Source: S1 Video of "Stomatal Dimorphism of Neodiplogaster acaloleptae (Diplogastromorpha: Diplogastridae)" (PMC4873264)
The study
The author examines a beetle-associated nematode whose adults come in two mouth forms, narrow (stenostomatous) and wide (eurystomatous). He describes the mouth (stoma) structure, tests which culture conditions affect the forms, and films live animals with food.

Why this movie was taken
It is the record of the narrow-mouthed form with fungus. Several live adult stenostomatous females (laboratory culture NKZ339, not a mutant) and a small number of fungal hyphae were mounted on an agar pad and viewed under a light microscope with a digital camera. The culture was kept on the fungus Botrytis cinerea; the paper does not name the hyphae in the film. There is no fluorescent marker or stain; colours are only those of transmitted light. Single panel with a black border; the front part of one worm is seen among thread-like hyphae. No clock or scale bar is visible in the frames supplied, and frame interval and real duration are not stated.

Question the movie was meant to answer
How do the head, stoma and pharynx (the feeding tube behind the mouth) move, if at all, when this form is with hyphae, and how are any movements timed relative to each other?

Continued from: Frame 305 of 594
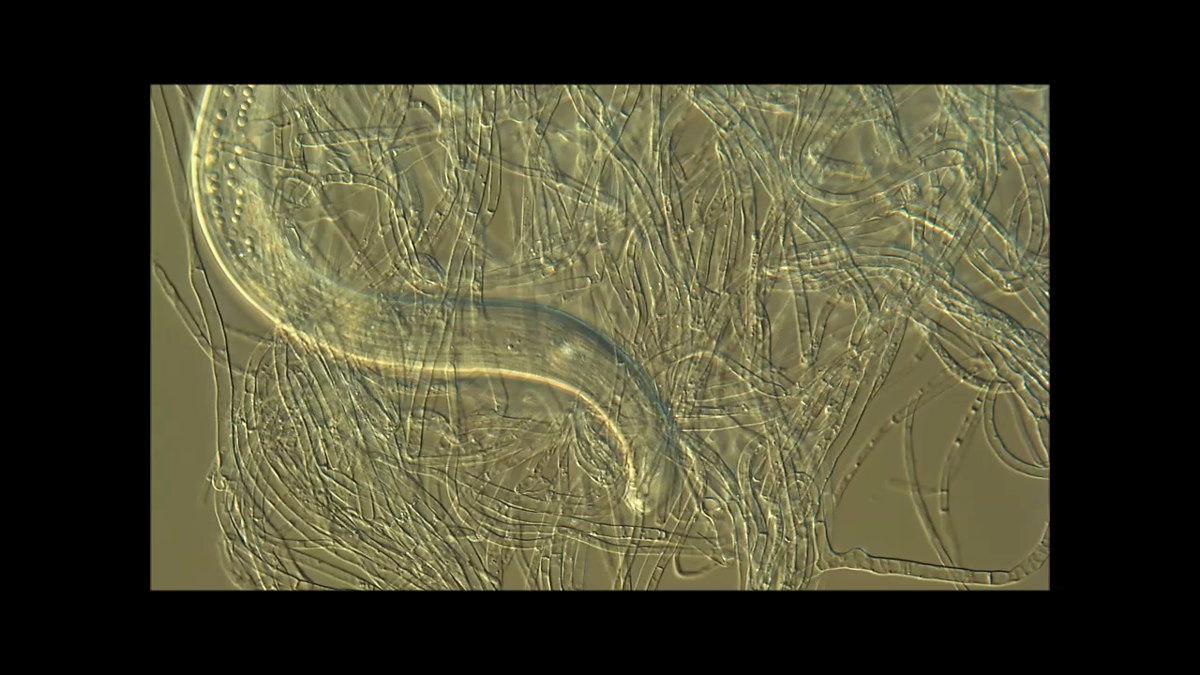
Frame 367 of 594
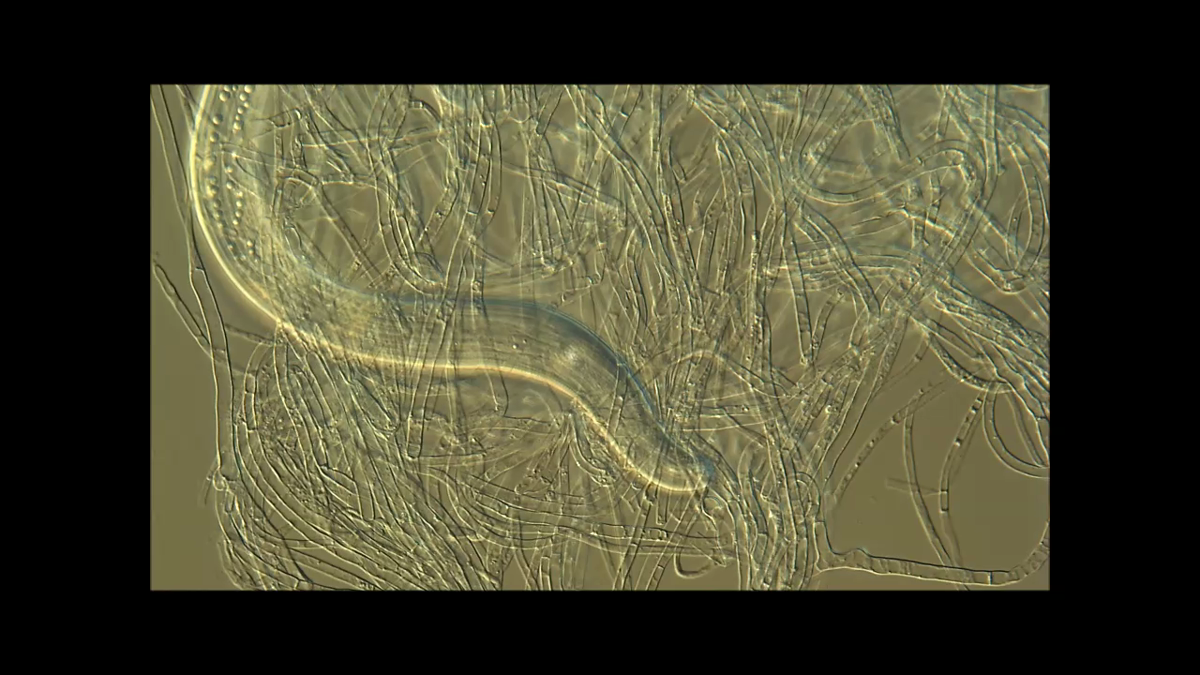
The worm swings her head back outward, leaving the site she had just reached and bringing her lips against a neighbouring bundle of hyphae. She begins slowly, unbends quickly through the neck, holds nearly still, and then flexes only the front of the head farther outward. That last flex takes the head past straight, so the front end is now S-shaped. Recoil of the stretched cuticle alone would not do this. Muscle on the outer side near the lips is probably shortening actively, with some independence from the neck. Repeated reversals with the trunk curve held still favour local searching, although hyphae crowded around the neck may also help guide the bend.

The median bulb shifts very little as the lips travel, and its lining stays a diffuse patch through the fast swing. During the near-still phase that patch weakens briefly twice, around frames 343 and 352 to 354, while hyphae beside it stay sharp. These could be two isolated openings at the new site, but the bulb is too far out of focus to be sure, and no sustained bout follows. The stoma remains unresolved, and no tooth stroke or puncture is visible.

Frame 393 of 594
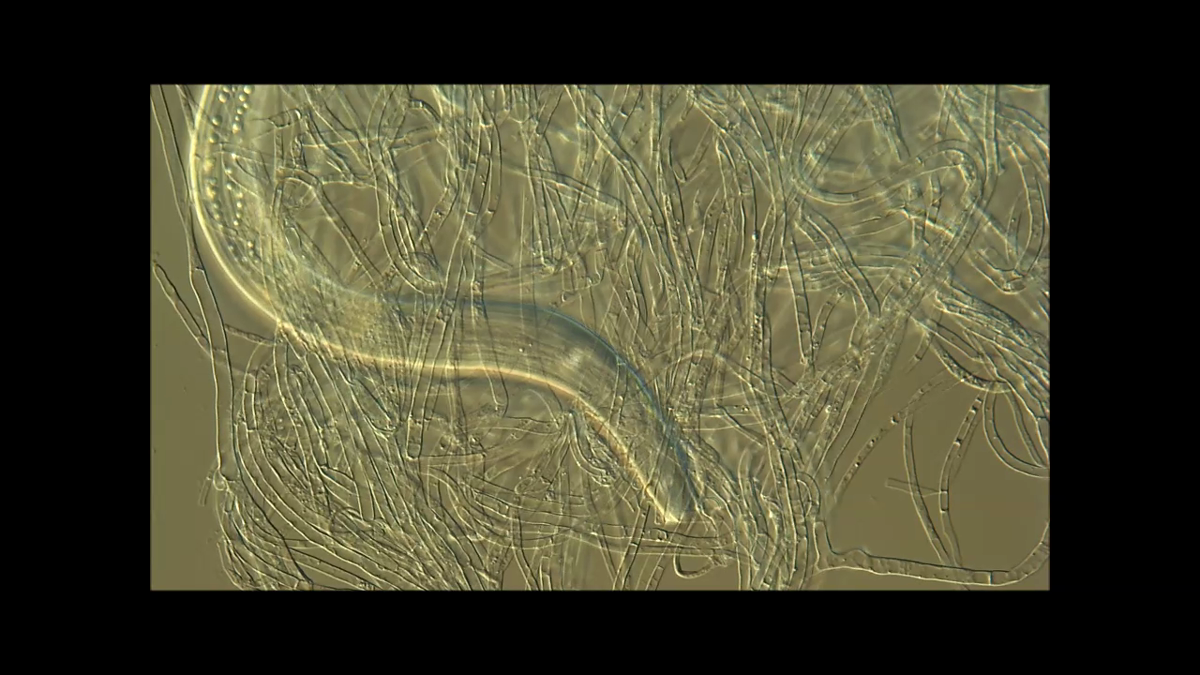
The worm gives up the outward flex of her head tip and swings her lips back toward the inside of the head curve, so the S-shape becomes one smooth bend. She holds the flex almost unchanged at first, begins to release it slowly, and then swings fastest at the end. The change is concentrated in front of the median bulb, while the neck and trunk curves hold. Muscle on the outer side near the lips is probably relaxing as the inner side shortens, although elastic recoil could account for the straightening part. This supports the earlier idea that the front of the head bends with some independence from the neck, and the short stay at the hyphal bundle again suggests searching.

The median bulb hardly moves, and its lining stays a diffuse patch, so no pump can be matched to the swing. The lips come into clearer view with faint lengthwise lines, but no tooth stroke is resolved and no hypha visibly breaks or empties.

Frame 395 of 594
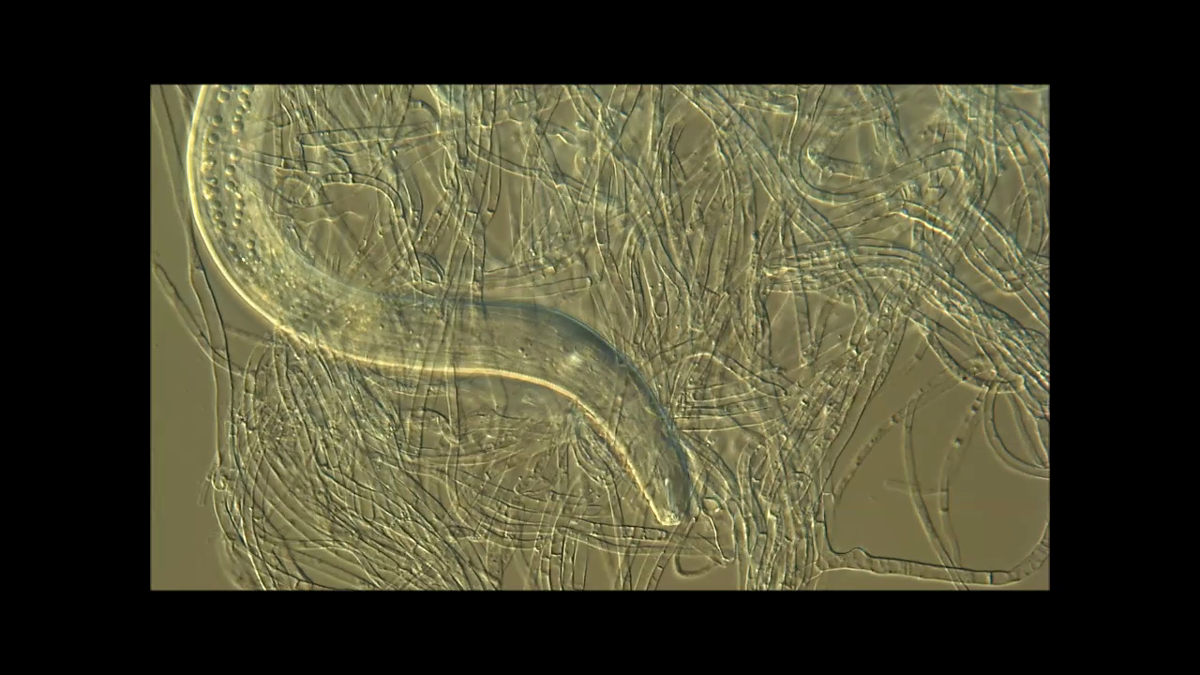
The worm has stopped the fast inward swing and holds her lips against the hyphae, with head, bulb and trunk almost unchanged in position. Body-wall muscles on the two sides of the head are probably in brief balance, as in the earlier pauses, though this interval is too short to show how long she will stay.

The main change is that focus moves deeper into her body, so hyphae lying across her fade. A short refractile streak appears just behind the lips, probably a stoma wall, and its sudden appearance is not evidence of a tooth stroke. The median bulb lining sharpens from a diffuse patch to a more compact piece in the same place. Focus alone can explain this one-way change, which lacks the repeated alternation seen during pumping. The mouth and bulb can now be followed together somewhat better, but neither visibly moves, and no hypha is seen to be pierced or emptied.

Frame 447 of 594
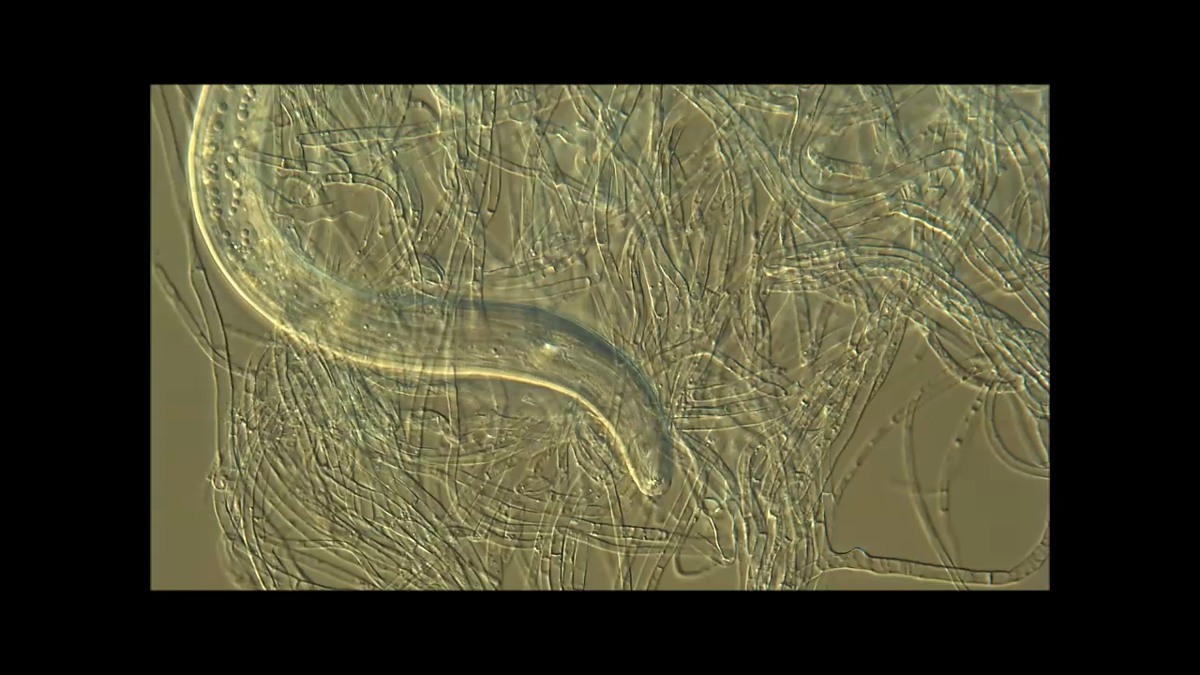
The worm searches one more site with her head tip, then backs away from it. She curls her lips toward the inside of the bend, holds the tight curl, eases it, and lastly withdraws quickly as the head unbends. Inner-side body-wall muscle near the lips probably shortens and then relaxes.

The median bulb stays put through the curl, which weakens my idea that small advances accompany inward bending. It then moves back with the front of the granular intestine, while the trunk keeps its curved path. This favours the whole front end sliding backward, probably a brief reversal, over the pharynx retracting alone, though some body shortening is possible. It is the first clear retreat here.

During the curl the stoma walls show as paired refractile rods that turn with the head, without resolvable movement of their own. The bulb lining stays compact with no convincing open-and-close cycle, so neither piercing nor pumping can be matched to this bend. No hypha visibly breaks or empties.

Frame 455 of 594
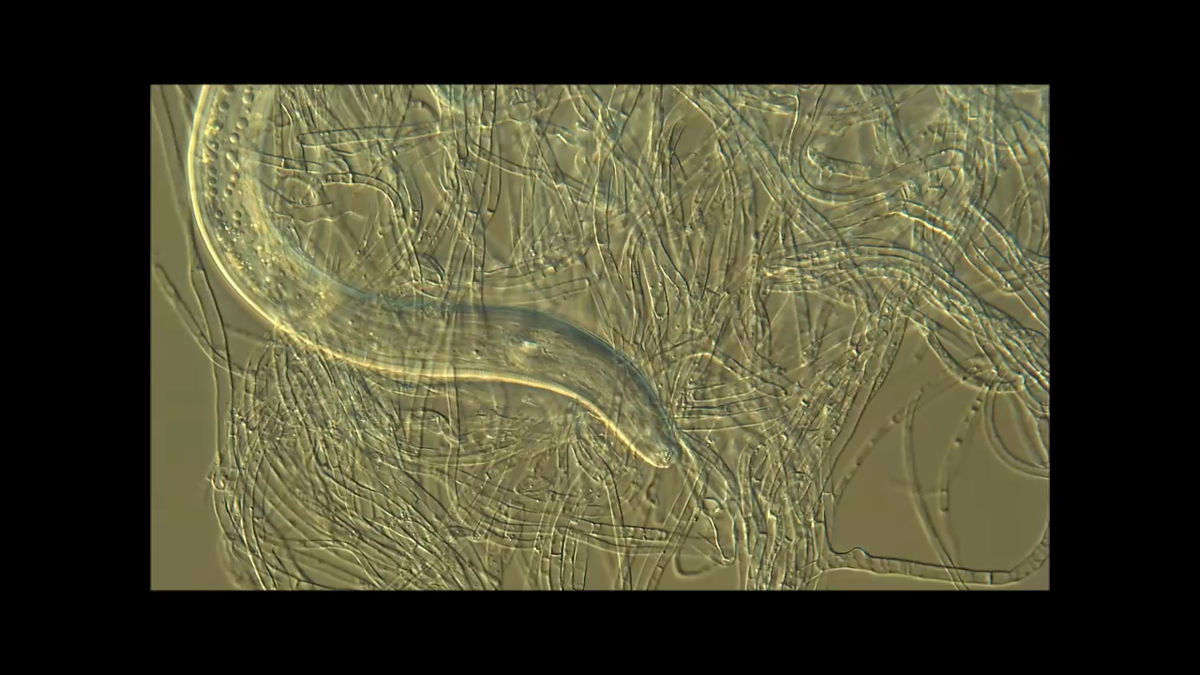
The worm continues the withdrawal she had just begun, so it is a sustained reversal and not a single flinch. Her median bulb slides steadily back along the neck, while her lips pull back and swing outward as the head unbends. The trunk keeps nearly the same curved outline, so she probably backs along her own track, with body-wall muscles sending a bending wave toward the head. The bulb's retreat accompanies a real retreat of the lips, which supports the whole front end sliding over the pharynx retracting alone. Muscle on the inner side of the head is probably relaxing too, although hyphae beside the neck could guide the straightening.

The bulb lining stays a small compact piece and becomes slightly thinner and fainter at the end, as fine lines near the body surface sharpen. Focus can explain this, so no pump is timed to the retreat. The lips leave without any visible tooth stroke or broken or emptied hypha, and the movie does not show what triggered the reversal.

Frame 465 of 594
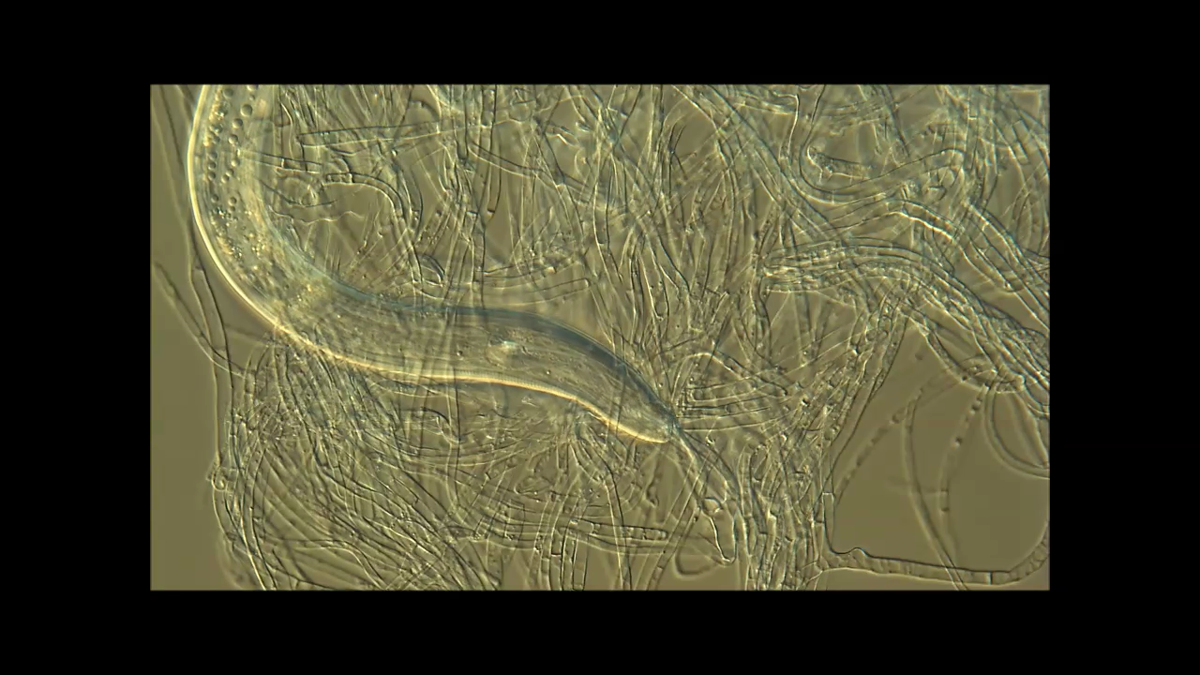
The worm keeps reversing, but her lips now swing outward instead of pulling straight back. Her median bulb slides steadily back along the neck, at nearly the same pace as before, while her lips move sideways toward the outer side of the bend with almost no net retreat. Unbending therefore probably offsets the backward slide at the mouth. The bulb-to-lip distance barely changes, which again fits the whole front end moving back over the pharynx retracting alone.

By the end the tip turns slightly outward relative to the neck, giving the front a faint S-shape. Outer-side muscle near the lips is probably shortening, as in the earlier outward flex, although hyphae touching the head could deflect it. She may thus be starting another search while still backing up.

The bulb lining stays compact within a pale oval, probably the bulb's muscle, and does not cycle while she backs up. The lips blur, and no tooth stroke or hyphal puncture can be resolved.

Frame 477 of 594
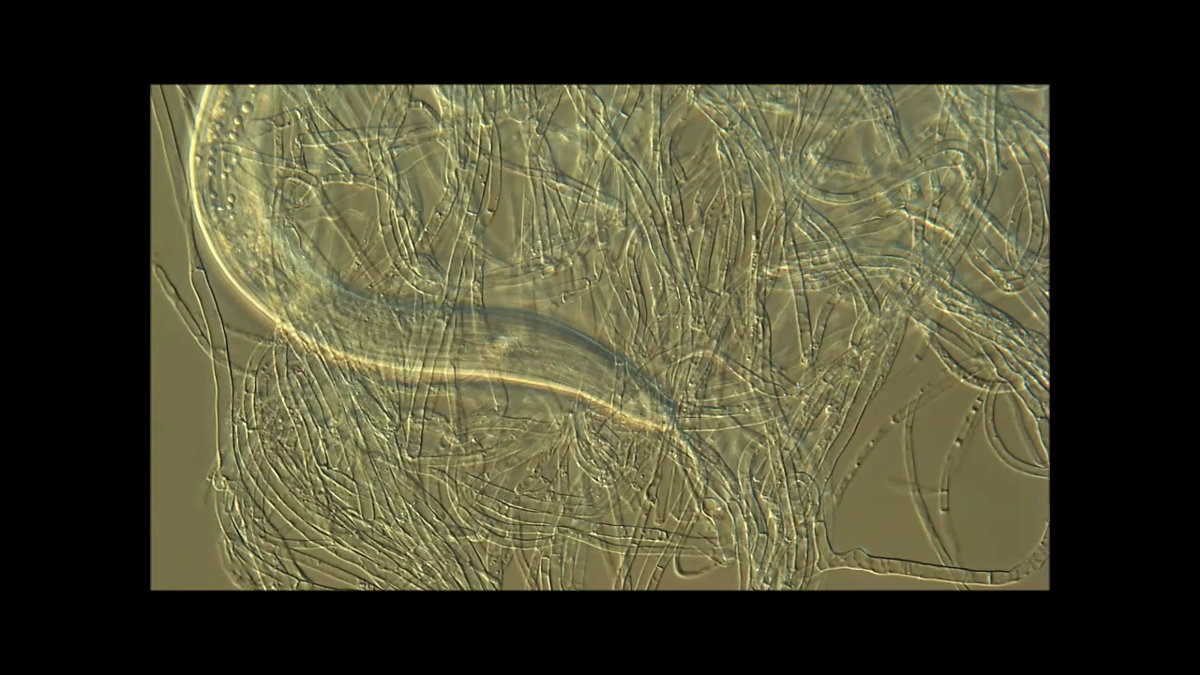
The worm has stopped reversing, and the outward swing of her head ends soon afterward. Her median bulb, which had been sliding back along the neck, now stays in place, and the trunk keeps its curve, so the backward bending wave has probably halted. Her lips travel only a short way farther outward at the start and then rest almost motionless against the hyphae. Body-wall muscles on the two sides of the head are probably back in balance, though hyphae crossing the front end may also help hold it. The swing slightly outlasts the backward slide, so the head can bend without the whole front end moving. No new search follows yet, despite my suggestion that one was starting.

The bulb lining changes from a compact piece to a broader, fainter patch early on, but overlying hyphae and fine lengthwise body lines sharpen as focus moves toward the surface. I would not call this an opening. The stoma is hidden, and no hypha visibly breaks or empties.

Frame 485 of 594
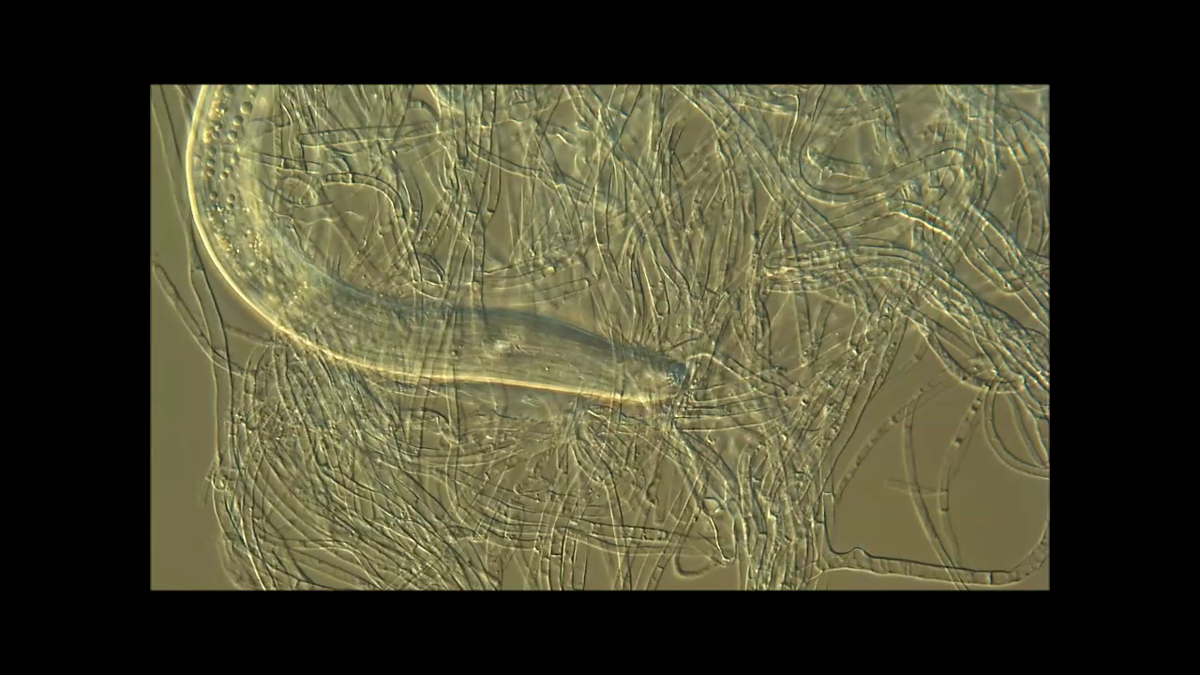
The worm ends her short rest and swings her head farther in the outward direction of the last movement, which now carries her lips toward the inside of the large trunk curve. She is resuming local searching after the reversal, without crawling. She holds still briefly, then sweeps her lips quickly across and slows as they reach hyphae beside the site she left. The neck, which was still bent the earlier way, unbends until the head is nearly straight, while the median bulb stays almost in place. Muscle on the side facing the inside of the trunk curve is probably shortening as the opposite side relaxes. Elastic recoil of the bent cuticle, or of hyphae pressing on the head, could help, since the head does not yet bend past straight.

The bulb lining remains a diffuse patch through the fast swing and looks more compact only near the end, as focus shifts, so I would not time a pump to this movement. The blunt lips end in view with fine lengthwise ridges, but the stoma walls are not clear, and no tooth stroke or pierced hypha can be seen.

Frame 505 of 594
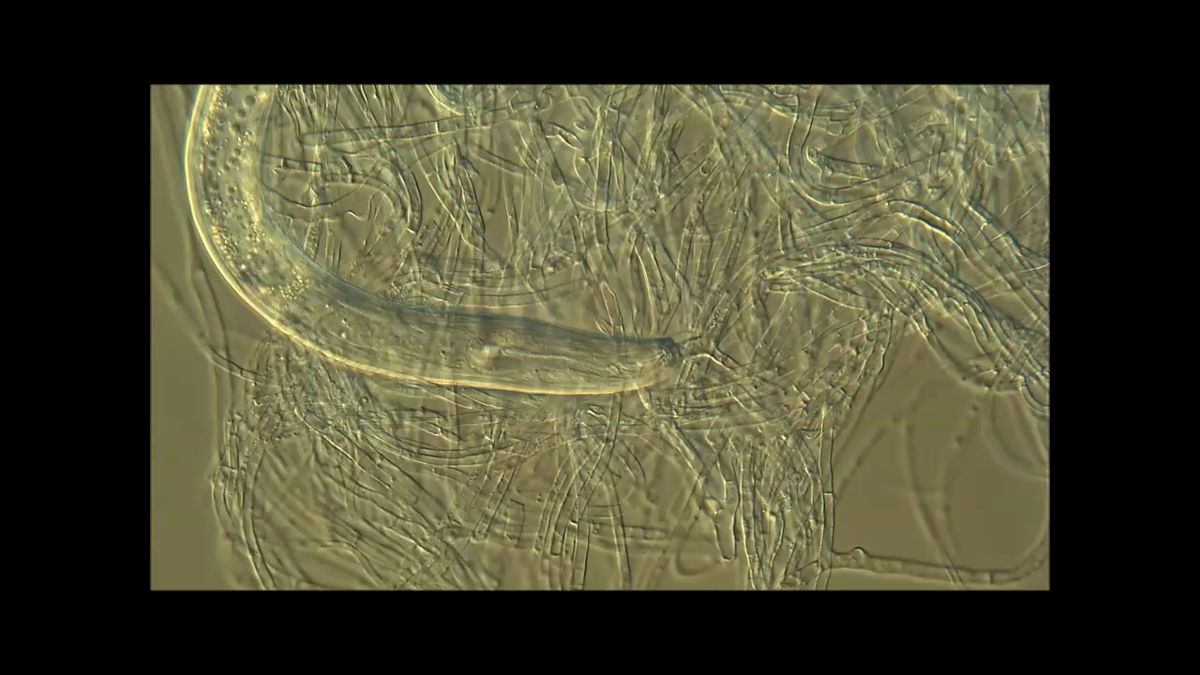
The worm holds her lips against the hyphae for most of this interval, then swings them farther toward the inside of the trunk curve, fastest at the end. The bend is mainly in front of the median bulb, so inner-side body-wall muscle near the lips is probably shortening in another local search. Her bulb creeps slightly backward, starting before the swing. The lips retreat less, so she may be backing up slowly, or the pharynx may be sliding a little within the head; the difference is too small to decide.

The anterior lumen emerges as a long, smooth line running forward from the bulb, and the bulb lining ends as a small rounded piece. Radial muscles could be opening it during the swing, but focus moves deeper into the body at the same time, so this is not a timed pump. The lumen has no kink like the first one. No tooth stroke, and no hypha breaking or emptying, can be resolved.

